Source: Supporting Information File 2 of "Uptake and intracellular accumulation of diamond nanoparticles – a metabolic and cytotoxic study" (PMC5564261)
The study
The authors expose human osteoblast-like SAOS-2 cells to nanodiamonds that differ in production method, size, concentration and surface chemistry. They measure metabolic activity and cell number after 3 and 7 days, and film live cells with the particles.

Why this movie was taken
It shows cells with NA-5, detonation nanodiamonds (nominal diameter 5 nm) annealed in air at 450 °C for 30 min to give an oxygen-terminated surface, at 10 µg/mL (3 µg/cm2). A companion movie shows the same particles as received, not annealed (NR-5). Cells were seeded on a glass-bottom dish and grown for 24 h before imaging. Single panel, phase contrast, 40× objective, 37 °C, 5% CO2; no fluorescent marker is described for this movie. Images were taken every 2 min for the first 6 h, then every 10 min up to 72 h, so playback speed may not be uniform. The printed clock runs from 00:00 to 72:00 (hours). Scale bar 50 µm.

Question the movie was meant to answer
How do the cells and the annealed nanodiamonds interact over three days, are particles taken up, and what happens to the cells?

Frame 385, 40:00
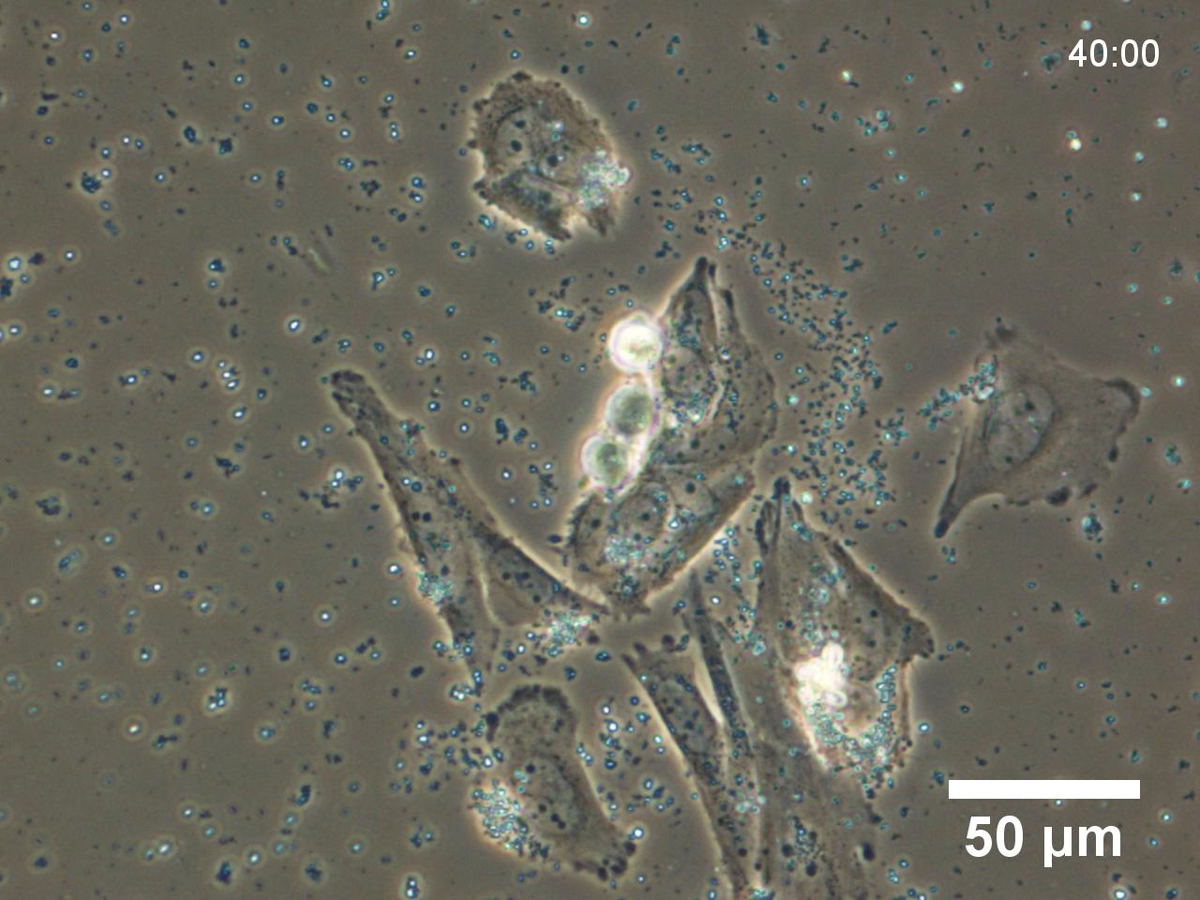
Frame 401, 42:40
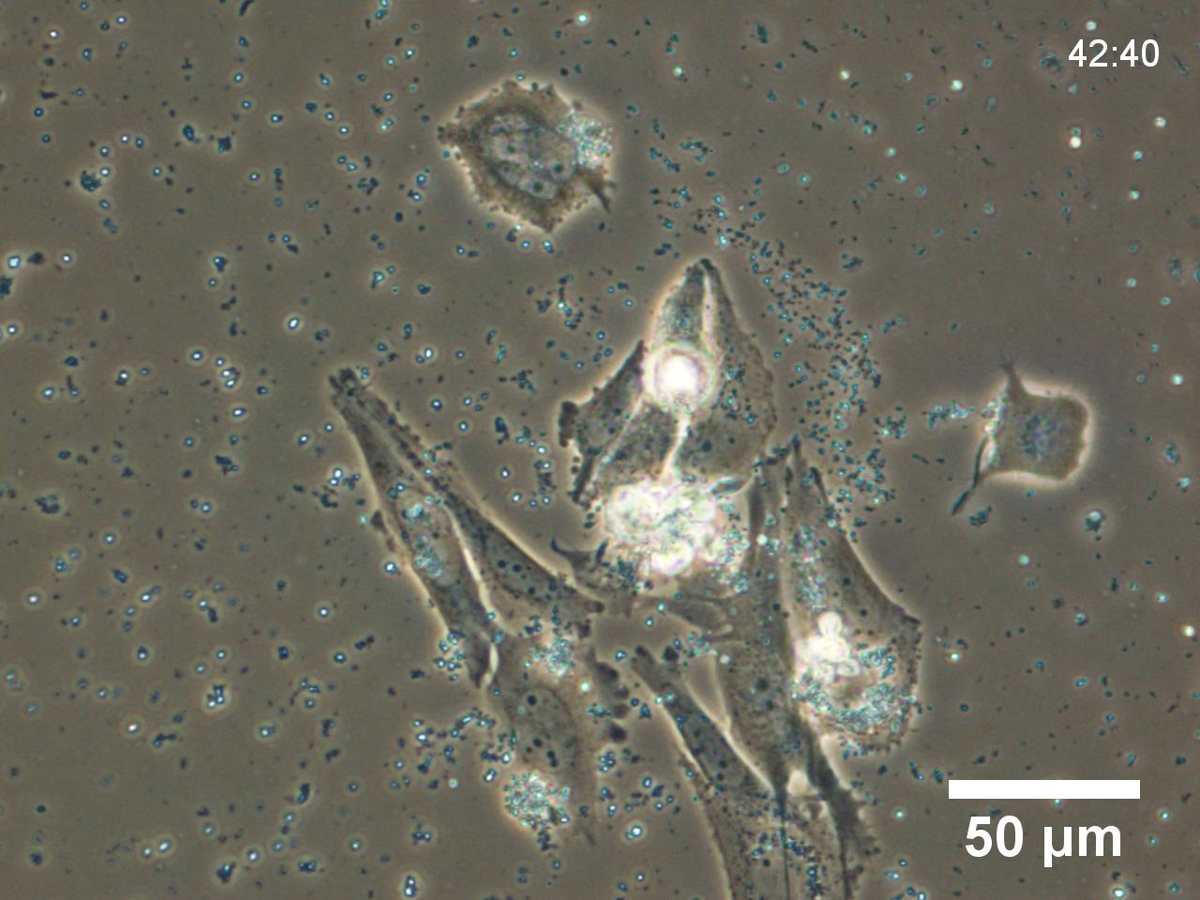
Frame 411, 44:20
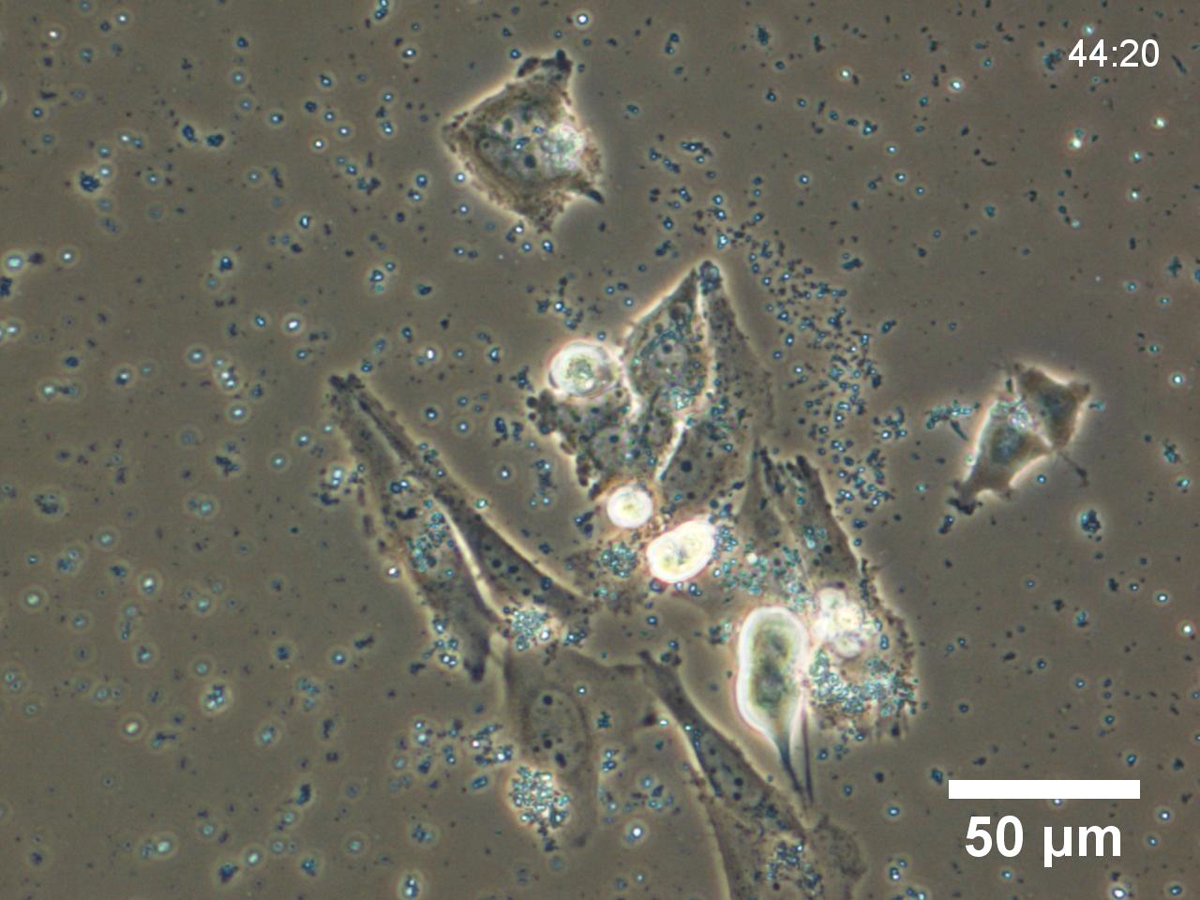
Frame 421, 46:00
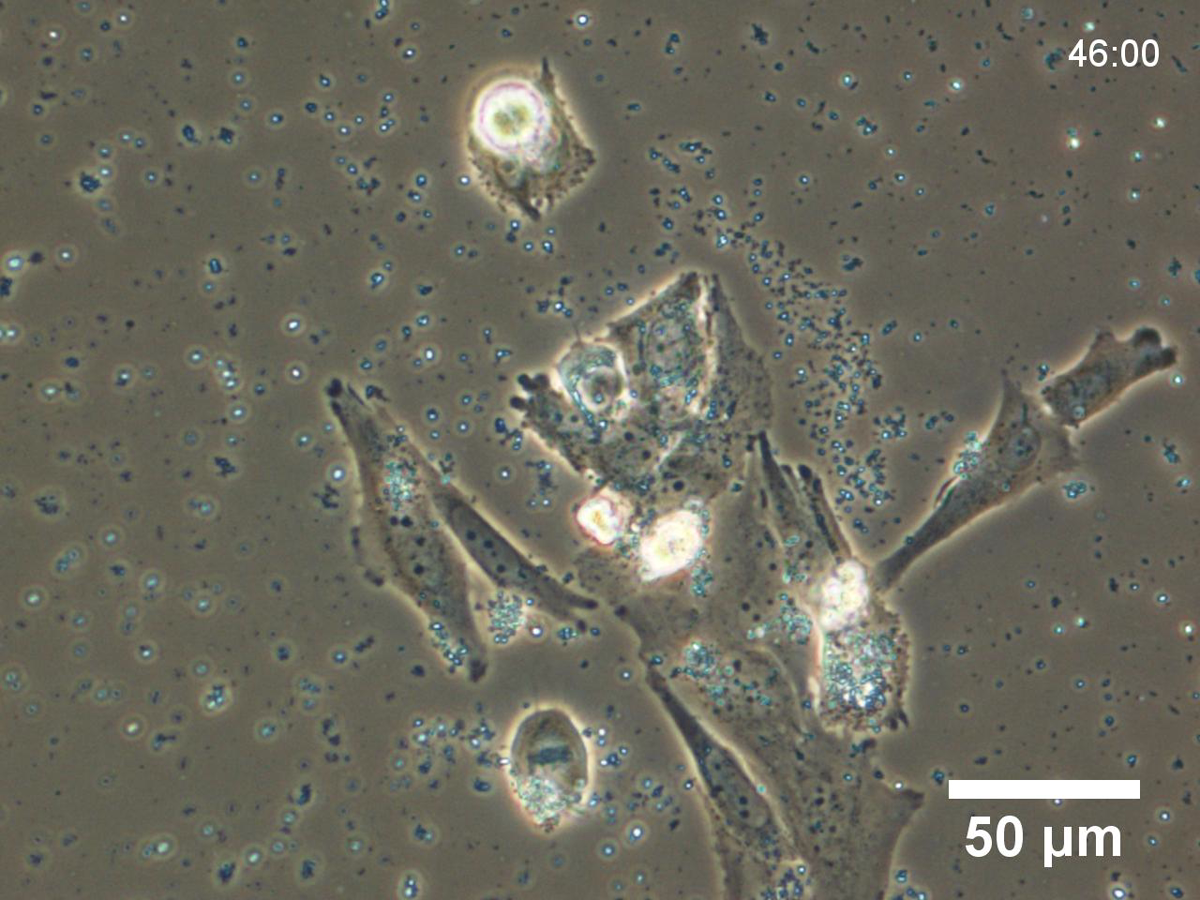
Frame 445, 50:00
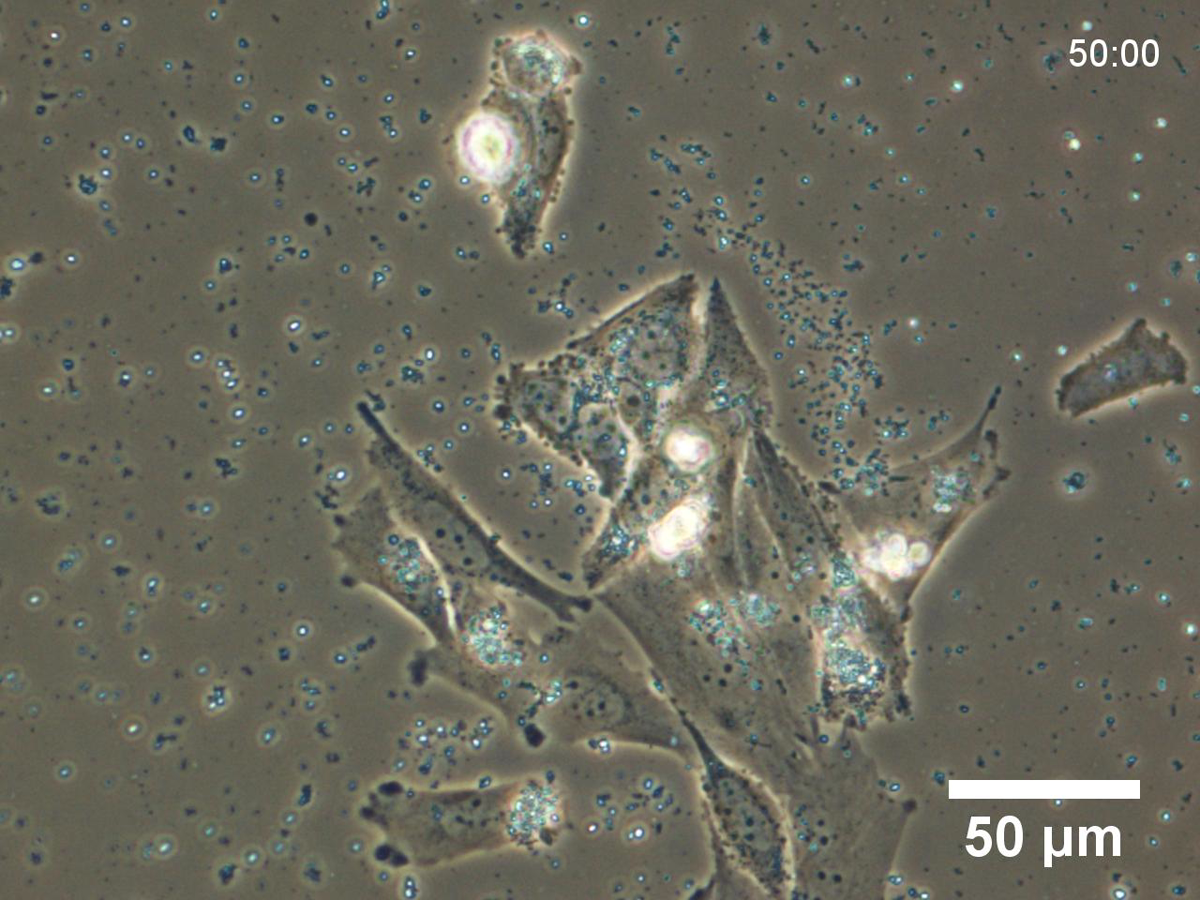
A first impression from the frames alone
Possible cell-in-cell (entosis-like) enclosure of an unspread daughter. Seen: after staying round from about 32:10, the sphere loses its bright halo near 44:50 while keeping a sharp circular outline. At 46:00 that circle has a dark core and lies within the outline of a spread neighbour. The circle then fades by about 48:00. No expanding lamella is evident in the sampled frames. Established: matrix-detached cells can invade neighbours by entosis, and the inner cell often dies and is degraded. Inference: halo loss with a persistent circle, then fading, fits enclosure at least as well as slow flattening, so the earlier 'delayed spreading' reading deserves re-examination.

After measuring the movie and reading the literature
Round daughter cell flattens; it is not swallowed
A single daughter cell that had stayed round for about 12 hours lost its bright halo because it flattened between its neighbours, with what appears to be its own nucleus and nanodiamond load visible until the film ended about 27 hours later, so the film does not show it being swallowed and destroyed.

The question was whether one long-lived round cell was swallowed by its neighbour. In this one event (1 of 1) it was not swallowed and destroyed. Limits first: there is no membrane, DNA or lysosome label and no z-stack, and the local nucleus count is not clean, because a second small nucleus near (635,385) also becomes clear from frame 429 and could not be traced.

Seen. The sphere is one daughter of a division at about 32:00-32:40; its sister spreads at once while it stays round and bright. It crosses the upper cells with its halo intact and rolls onto the left of the cluster by 44:10. The saturated fraction of its disc falls from 0.84 to 0.04 between 44:10 and 44:50, with steady background and sub-pixel drift, then rebounds slightly to about 0.1. As the halo goes, a particle cluster shows inside the cell, dark ruffles or blebs appear at its margin, and thin fibres remain at its edge. The 'circle inside a spread neighbour' at 46:00 is the cell's own outline around a smaller bright-rimmed body. By 47:20 that body is a flat nucleus with two nucleoli and a particle cap, followed to 72:00. The nuclei on either side stay round. The first reader's refutation, a new flat nucleated cell, is met by continuity rather than by the count.

Comparison. Two other spheres in this movie clearly flatten into nucleated cells. Others do not: one is still round at frame 542, one elongates without a clear nucleus, one is unreadable. The two other movies cannot test the point.

Literature. Mitotic entosis exists (PMC5505699). Its expected signs, crescent host nucleus and large vacuole, are absent here; but 12-18% of internalised cells can be released alive (PMC10907354), so a brief overlap with escape keeps about 4%.

Source paper. It reports 14 cytokineses, most cells surviving and two or three deaths, with NA-5 at this dose near control at day 3 and not reduced at day 7. Cell-in-cell and delayed spreading are not in its account of this movie.

Untested: why this daughter stayed round for about 12 h, and whether nanodiamonds matter. A second sphere lasted about 13.5 h, but its origin is unresolved, and a third took only about 3.5 h of tracked time. Inferred: that the circle at 46:00 is the nucleus. The finding should score low.

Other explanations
1. Entosis with degradation: about 2%. For: mitotic daughters can enter adherent neighbours (PMC5505699); circle-in-outline look at 46:00. Against: no shrinking inner cell or vacuole, no crescent host nucleus, and a flat nucleus with its particle cap stays to 72:00.
2. Brief enclosure then escape: about 4%. For: PMC10907354 reports that 12-18% of internalised cells were released and look normal, so survival does not exclude it; the sphere lies within the upper cells' outline at 390-406. Against: its halo there is undiminished (0.87-0.88), which fits a sphere on top, and it rolls clear at 407-410; at 411-428 the circle has ruffled free edges.
3. Sphere lost and an unrelated cell moves in: <1%. Against: morphing in place, particle cluster seen in the sphere at 411-413 and in the flat cell afterwards.
4. Focus or illumination artefact: <1%. Stable background and drift; the focus shift at 428-429 comes later.

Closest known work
PMC5505699 (passages opened): live imaging of mitotic daughters penetrating adherent neighbours. Same: round daughter next to spread cells. Differs: there the inner cell is enclosed; here the cell flattens and stays.
PMC10907354 (passages opened): entosis signs are a crescent host nucleus and a large vacuole, neither seen here; 12-18% release is the loophole for rival 2.
PMC10104879 (abstract only): mitotic cells cannot reinforce matrix adhesion, which prevents spreading; background.
PMC5564261 (opened): same movie, reports survival after cytokinesis.
Searches for nanodiamond or delayed post-mitotic spreading and SAOS-2 entosis gave no direct match. Left as new: nothing established; only the 12 h delay is undescribed in what I read.

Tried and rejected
The circle at 46:00 as an engulfed cell: rejected, it becomes a persistent nucleus. The bright mass at 52:10-52:50 in the same place as the inner cell re-emerging: it is a bright round body that crosses from the right at 52:00 and has moved left by 53:10, leaving the flat cell intact. Frames 390-406 as enclosure: halo undiminished. Origin of the second sphere: traced back to a crowded area at 285-289, with a defocused frame at 295, and not resolved. Origin of the small nucleus: not resolved. First all-movie blob tracker returned nothing; the lighter one also picks up debris and breaks tracks.

